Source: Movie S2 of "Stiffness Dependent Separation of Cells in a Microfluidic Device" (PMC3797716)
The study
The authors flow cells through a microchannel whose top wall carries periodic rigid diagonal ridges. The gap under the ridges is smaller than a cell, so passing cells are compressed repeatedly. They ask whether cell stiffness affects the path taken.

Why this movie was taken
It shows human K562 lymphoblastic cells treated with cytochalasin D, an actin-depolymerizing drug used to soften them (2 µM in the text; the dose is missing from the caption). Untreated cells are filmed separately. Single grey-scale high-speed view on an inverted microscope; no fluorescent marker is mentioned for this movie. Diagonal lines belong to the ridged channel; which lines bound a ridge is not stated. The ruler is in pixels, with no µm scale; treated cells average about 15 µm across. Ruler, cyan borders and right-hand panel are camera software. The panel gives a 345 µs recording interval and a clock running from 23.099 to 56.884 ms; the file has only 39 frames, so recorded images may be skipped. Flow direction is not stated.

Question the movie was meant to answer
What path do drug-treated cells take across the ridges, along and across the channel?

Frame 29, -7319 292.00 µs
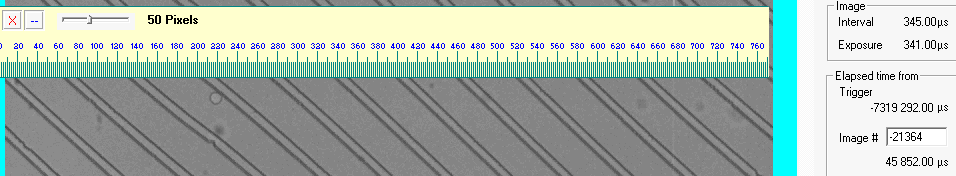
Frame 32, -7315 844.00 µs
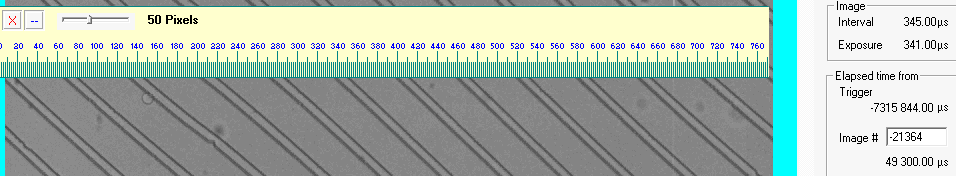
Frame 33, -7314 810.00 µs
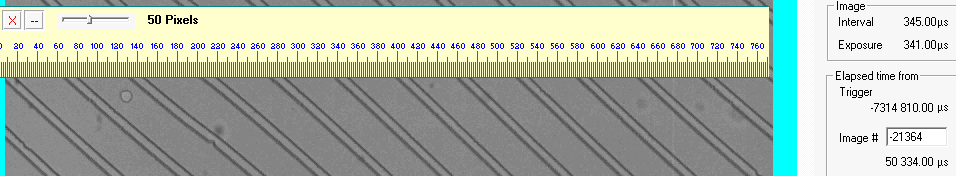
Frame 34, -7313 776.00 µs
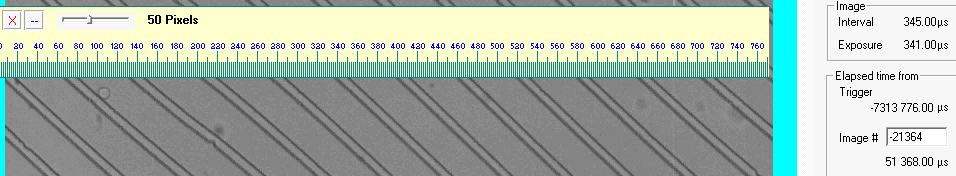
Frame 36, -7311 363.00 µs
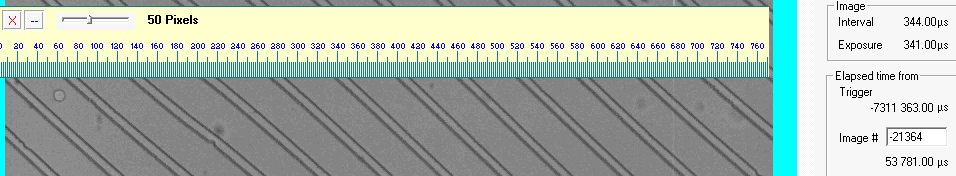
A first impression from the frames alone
The slowing and the outward turn at each pair may be one event: motion along the ridge drops, but motion across it does not. The notes treat the slowing at the pairs and the zigzag as separate and suggest resistance or friction for the slowing. Resolving the motion relative to the diagonals gives another reading. Over a pair the cell runs at about 20-22 mm/s along the channel and turns away from the ruler by about 0.4 diameter in about 1 ms (if it is near average size). In the wide space it runs at about 25-26 mm/s and drifts toward the ruler by roughly a fifth to a quarter of a diameter per ms. With diagonals at roughly 40-45 degrees, velocity perpendicular to the ridge stays the same or rises (roughly 15-20% by my rough estimate), while velocity parallel to the ridge falls by nearly half. Fluid does this by itself at a shallow gap: flux conservation keeps or raises the crossing component, and the lower height cuts the along-ridge component. Contact resistance from a stiff cell should reduce the crossing component first. On this reading the dip is not evidence of resistance to squeezing, and the softened cell behaves almost like a tracer. The positions come from the contact sheets, with about one pixel of error on a cell about ten pixels wide, so the size of the effect is uncertain.

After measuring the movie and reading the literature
One softened cell crosses ridges like the fluid
In one filmed drug-softened cell, passing under a ridge slows only the motion along the ridge while the motion across it gets slightly faster; red cells in another movie turn the same way, so the slowing need not mean that the cell resists squeezing.

The decisive tests of cause are missing: no flow simulation with the real gap, no beads at the same flow, and no untreated cell at matched speed. What follows is one softened cell, with comparisons from two other movies.

Is a softened cell held back when it is squeezed under a ridge? In Movie S2 its channel speed does drop at each narrow line pair, and it turns away from the ruler there. The pairs are the ridges, seen as closed bars in Movie S3. I tracked the cell with the true clock times and split its motion across and along the ridges.

The first reader's estimate holds. Nine of nine ridge steps are faster across than all fourteen groove steps, on average 15.2 against 12.7 px/ms, while motion along the ridge falls from 17.7 to 10.4. A fold over about ten cycles shows no crossing dip. Tracking error is far too small to matter. One mixed step, 12-13, looks slow, probably from a clock slip that leaves the fit unchanged. A very brief stall could still be missed.

Red cells in Movie S3 should fit through the gap uncompressed, so they serve as tracers. Their streaks turn across the ridge beneath it: the along/crossing ratio falls from 1.23 to 0.41, close to the softened cell's 1.56 to 0.48. Their streaks shorten along the ridge but do not lengthen across it, so the crossing rise is shown for the cell and not for tracers.

Stiffer cells look different. HeyA8 cells in that movie lose over nine tenths of their crossing velocity at the upstream edge, though the groove value rests on six steps. The untreated K562 cell in Movie S1 nearly stops at six of nine ridges; at three no stalled step was caught.

The best reading is hydrodynamic, at about 0.85: the shallow gap throttles flow along the ridge while conserved flux keeps fluid crossing it, and the cell goes along. That mechanism is inferred.

The authors mostly say this already. Their text has soft cells following streamlines, and Fig 3C draws the zigzag. A later paper on such a device, PMC5435733, says soft live cells move perpendicular to the ridges. Only the resolved velocities and the red-cell comparison are left as new, and they confirm the model.

One caution: the S2 cell passes a ridge about every 3 ms, the S1 cell every 85 ms, or 32 ms per pitch in its fastest step. Fast flow sends most cells to the soft outlet. These two movies alone do not separate softness from speed.

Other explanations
1. Contact resistance slows the cell at the pairs. For: channel speed drops about 17%. Against: the elastic force is normal to the ridge (paper) and should cut the crossing component on entry, yet it is higher in 9 of 9 ridge steps; HeyA8 and untreated cells show large crossing losses. A small resistance hidden beneath a flow speed-up, or a stall shorter than the sampling, is not excluded. As main cause about 0.08.
2. Fast flow rather than softening makes it tracer-like (compatible with the hydrodynamic reading). For: about 3 ms per ridge in S2, about 85 ms in S1 including stalls, about 32 ms per pitch in S1's fastest step (my arithmetic); the paper says most cells go to the soft outlet at high flow. Flow rates are not given for either movie, and cell speed is not flow speed. Untested; about 0.5 that it contributes substantially.
3. Tracking or clock artefact. Against: synthetic error below 0.1 px against turns of 4-5 px; the one apparent clock slip does not alter the fit. About 0.01.
4. Displacement to slower fluid layers under the ridge. Height alone should slow both components; it may alter the amounts. Height was not measured. About 0.05 as main cause.

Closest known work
Nearest: PMC3797716 (source, opened): same mechanism stated and simulated (Fig 3C). Left as new: only the resolved velocities of one cell and the red-cell comparison, which confirm that model.
PMC5435733 (opened, passages): same type of device; live, soft cells 'moved perpendicular to the ridges consistent with softness', dead ones parallel. Same direction result; different cells, no velocity split in the passages read.
PMC7332299 (opened, passages): a soft cell 'either deflects perpendicular to the ridge or moves undeflected', a stiff one along it.
PMC5727182 (opened, passages): point-particle streamlines under diagonal ridges and 4 and 7 um particles whose path depends on height.
PMC5802930 (opened, keyword search only): cell tracking in ridged channels; no passage on velocity components found.
PMC13378550 and PMC12621959 (seen in search only): ridge microvortices position cells.

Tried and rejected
Two-zone slowness fit on the S1 track gave zero groove slowness, because each 36-57 ms step covers up to more than a pitch; raw dwell steps used instead. Red-cell frame-to-frame speed: steps are about one pitch long. Crossing extent of red-cell streaks gave no change, so no tracer speed-up is claimed. HeyA8 links miss most of the fast groove flight, leaving 6 groove steps. The searches did not retrieve earlier work on particles over slanted grooves or cavities.

